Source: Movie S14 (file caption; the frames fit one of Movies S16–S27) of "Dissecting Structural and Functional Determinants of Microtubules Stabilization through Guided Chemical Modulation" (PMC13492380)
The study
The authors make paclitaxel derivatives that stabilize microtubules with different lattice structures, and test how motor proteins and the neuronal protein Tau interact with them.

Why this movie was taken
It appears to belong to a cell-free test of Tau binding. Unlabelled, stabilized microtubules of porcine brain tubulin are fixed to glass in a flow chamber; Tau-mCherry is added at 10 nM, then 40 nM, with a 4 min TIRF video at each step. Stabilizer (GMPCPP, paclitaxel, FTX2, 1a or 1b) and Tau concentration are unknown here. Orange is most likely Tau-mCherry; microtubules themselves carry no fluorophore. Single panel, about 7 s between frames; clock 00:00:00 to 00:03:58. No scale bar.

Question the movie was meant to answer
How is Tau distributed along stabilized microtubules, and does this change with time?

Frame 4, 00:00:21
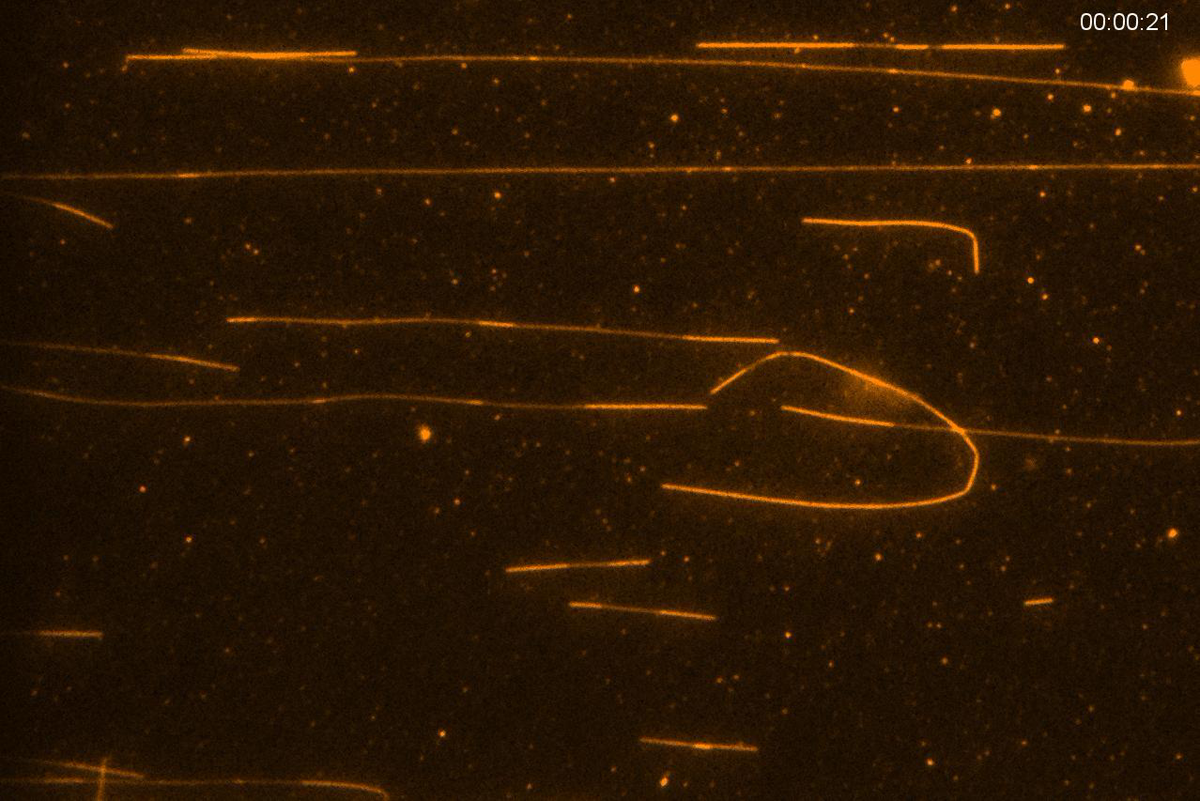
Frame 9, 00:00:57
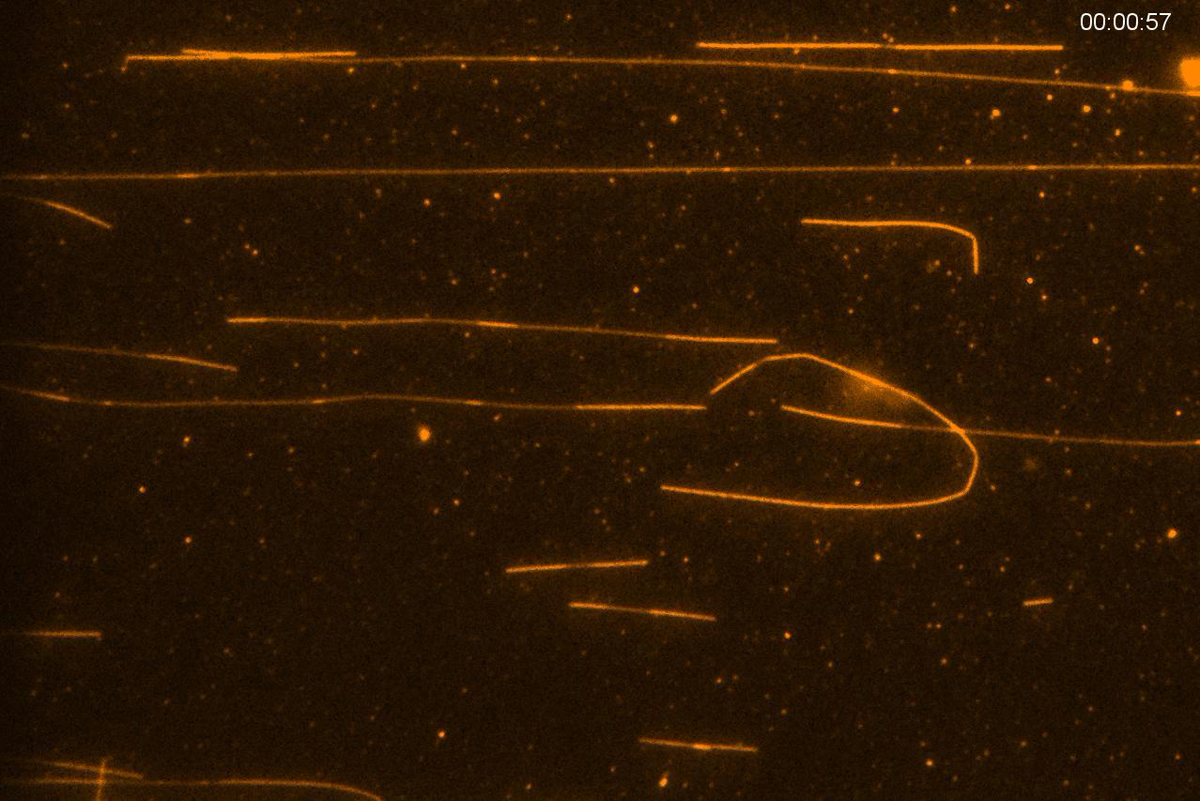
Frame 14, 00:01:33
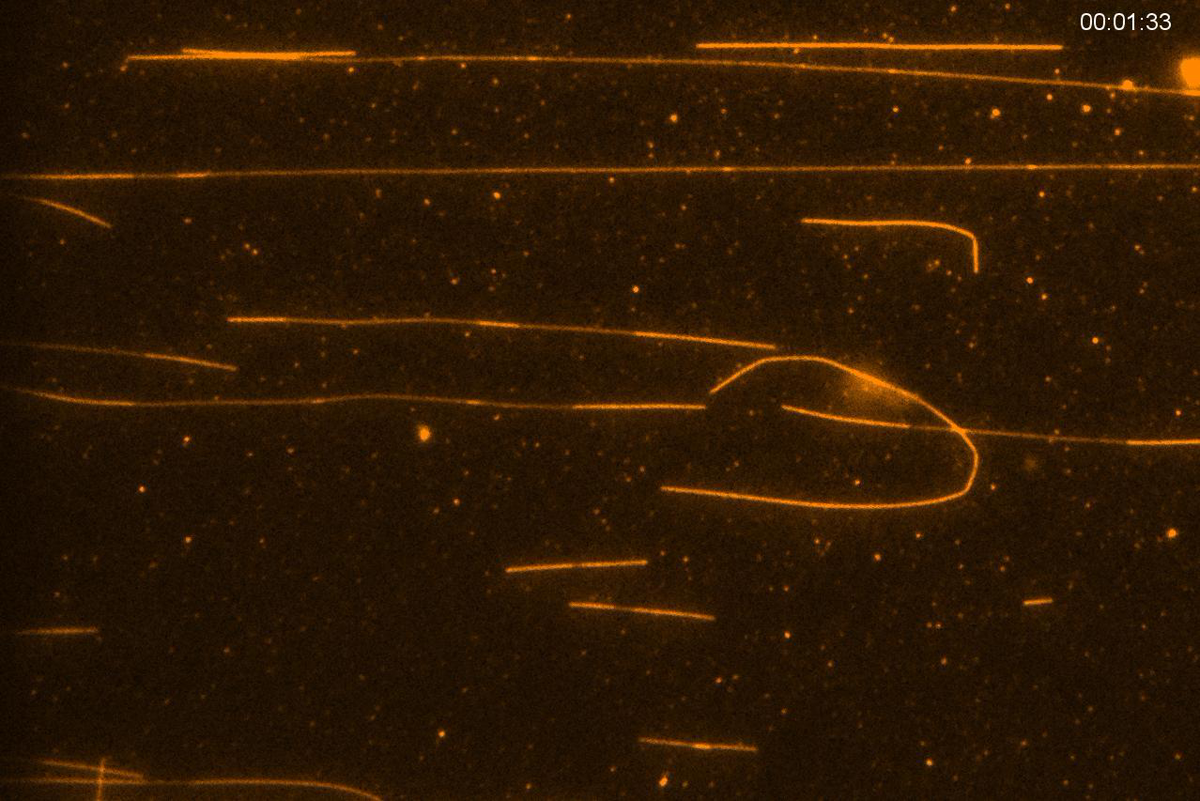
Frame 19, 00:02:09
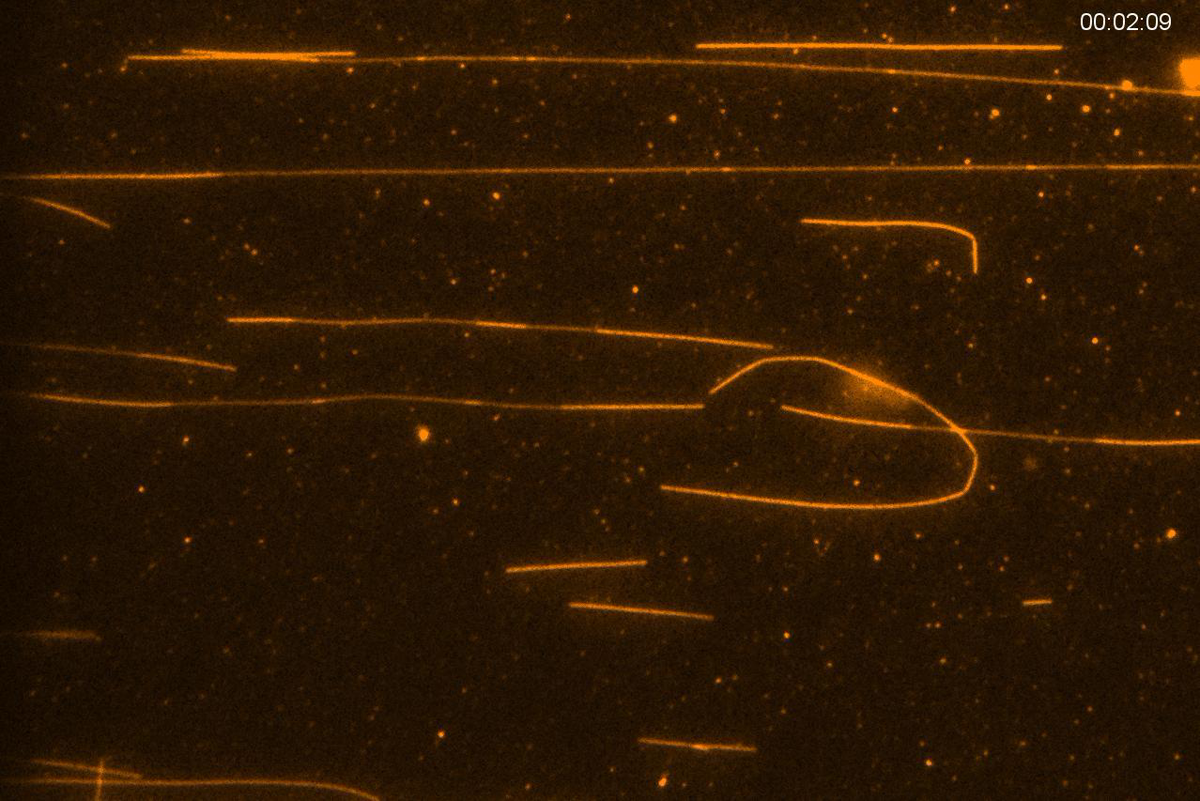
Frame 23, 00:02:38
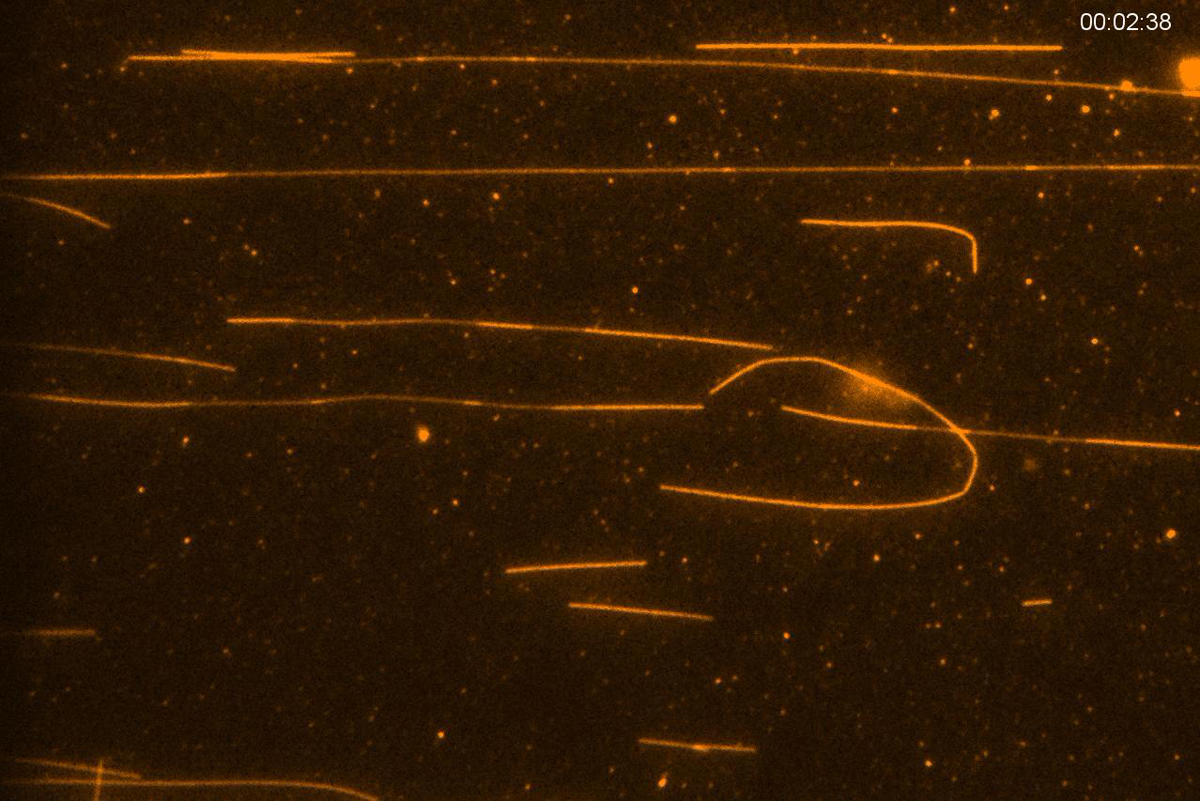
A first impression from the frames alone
New dense Tau patches often start a short distance ahead of an existing dense edge and are then absorbed by it. Seen: five new patches start in sparse lattice and four later join dense Tau beside them. The last starts about 2 µm beyond the middle patch of the upper filament at 00:03:07, while long sparse stretches farther away gain none. On the very long straight microtubule and the far end of the lower filament, patches start ahead of an incoming segment. Inference: a dense segment may alter the lattice some distance beyond its edge and lower the barrier to nucleation. Alternatively, patches start at random, or at lattice defects, and the near ones are simply absorbed first. Five events cannot decide.

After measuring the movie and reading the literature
Six new Tau patches: no nearer than chance
Six new dense patches of the protein Tau appeared on bare stretches of microtubule and five were swallowed by growing neighbours, but their distances from the nearest dense patch could not be told from random placement.

Limits first: the main movie offers six births, chosen by eye and not blinded; no power calculation was made, and the source paper's figures could not be viewed.

Tau binds microtubules sparsely or as dense envelopes with sharp edges. The first reader saw new dense patches start just ahead of an edge and then be absorbed, and proposed that an edge prepares the lattice beyond it.

File order suggests this is Movie S21, 40 nM Tau on paclitaxel-post microtubules. The presumed 10 nM predecessor shows the same field, so I registered the two and joined their kymographs.

Patches are real. Six appear in sparse lattice and five later merge with dense neighbours. Three are the reader's; three were missed. Two of the reader's five are not births: the hook patch existed at 10 nM, and the patch beneath the segmented filament enters from the border.

The proposed pattern was not found. The nearest dense edge one frame earlier was 1.8 to 5.9 um away. Ranked against all sparse sites of the same microtubule, the six average 0.50, as for random placement (P=0.51); 2 of 6 lie within 3 um, against 42% expected. Four movies together give 29 births with mean rank 0.56 (P=0.86); 18 interior births give 0.49 (P=0.42).

Some counts lean the other way. Three of three interior births at 10 nM lie at 1.3 um (P=0.039, one of about sixteen tests), and seven of seven in the presumed 1b movie lie within 3 um, where 73% are expected (P=0.066). Early 10 nM nuclei are clustered (n=39, P=0.016), those in the 1b movie are not (n=32, P=0.51); clustering could mean predisposed lattice or help from neighbours. A modest or short-range effect is therefore not excluded.

What chooses the sites is untested. One patch stops at a step in sparse Tau level that was present before, and one starts near a step; but only one of six births is at a step, and another edge crossed one. Lattice type was not measured.

The paper reports envelope growth and coverage, not birth positions, in the text read. Tau-driven lattice compaction is established; the primary paper was unavailable. The best reading is ordinary nucleation and merging, with no detectable preference for sites ahead of an edge.

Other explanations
1) A dense edge lowers the nucleation barrier ahead of it. For: upper-MT birth at 2.1 um and bottom-MT birth at 1.8 um; 3 of 3 interior 10 nM births at 1.3 um (P=0.039, one of about 16 uncorrected tests); 1b 7 of 7 within 3 um (P=0.066); early clustering of nuclei at 10 nM (below) could also be neighbour help. Against: mean rank 0.50 (n=6), 0.56 (n=29), 0.49 (n=18). Sparse Tau ahead of an edge: no build-up beyond blur at four edges; two even show a dip at 4-12 px (rough measure). About 15%. Effects below about 0.5 um cannot be separated from growth.
2) Early nuclei cluster because some lattice is predisposed, or because neighbours help. 10 nM same field, file frames 4-6: median spacing 23 px against 42, P=0.016 (n=39 nuclei); presumed 1b: 17 against 17, P=0.51 (n=32). Does not separate the two causes; 1 of 2 movies.
3) Old dim nuclei revealed at 40 nM. True for the hook and for partial spots on the top short MT. No earlier spot at x=96, 109, 224, 294; not testable for the two bottom-MT births.
4) Edge covering only some protofilaments. Against: gap at or below sparse level, e.g. lower MT frame 9, 18-34 beside a patch at 68-91.
5) Registration or focus artefact. Against: gaps persist about 2 frames or more after registration.

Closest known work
PMC13492380 (source, opened): same movies, envelope growth on PTX MTs; birth positions not analysed. PMC13619133 (opened, passages), nearest other paper: envelopes form on compacted GDP or reversibly expanded taxol lattices and not on GMPCPP; Tau compacts the lattice and can displace taxol (citing Tan 2019, Siahaan 2019 and 2022). Same mechanism as the reader's inference uses; nothing in the passages read on births ahead of an edge. PMC13128492 (opened, passages): cohesive cooperative envelopes; no match for nucleation or merge. PMC9613621 (tried from memory as Siahaan 2022): not in the open collection, so the primary paper is unread. PMC8713758 (title and abstract opening only): stabilizing agents cause lattice defects through protofilament number. Left as new: only a negative count of birth distances in these movies.

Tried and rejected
Two automatic detectors gave many false births from flicker in dense filaments and noise; replaced by a list curated by eye from kymographs, not blinded, with local thresholds and a same-microtubule, same-moment null. Three listed PTXpre births had no earlier edge and dropped out. Left out: a weak tip on the bottom MT at path ~280, the hook crossing point, image borders and spots already present. About 16 position tests and 4 clustering tests, none corrected.
Not run: power calculation, blinded curation, single-molecule dwell time against distance, Tau washout for site recurrence, a statistical test of step coincidence. These would be needed to exclude a modest edge effect or to claim lattice steps.

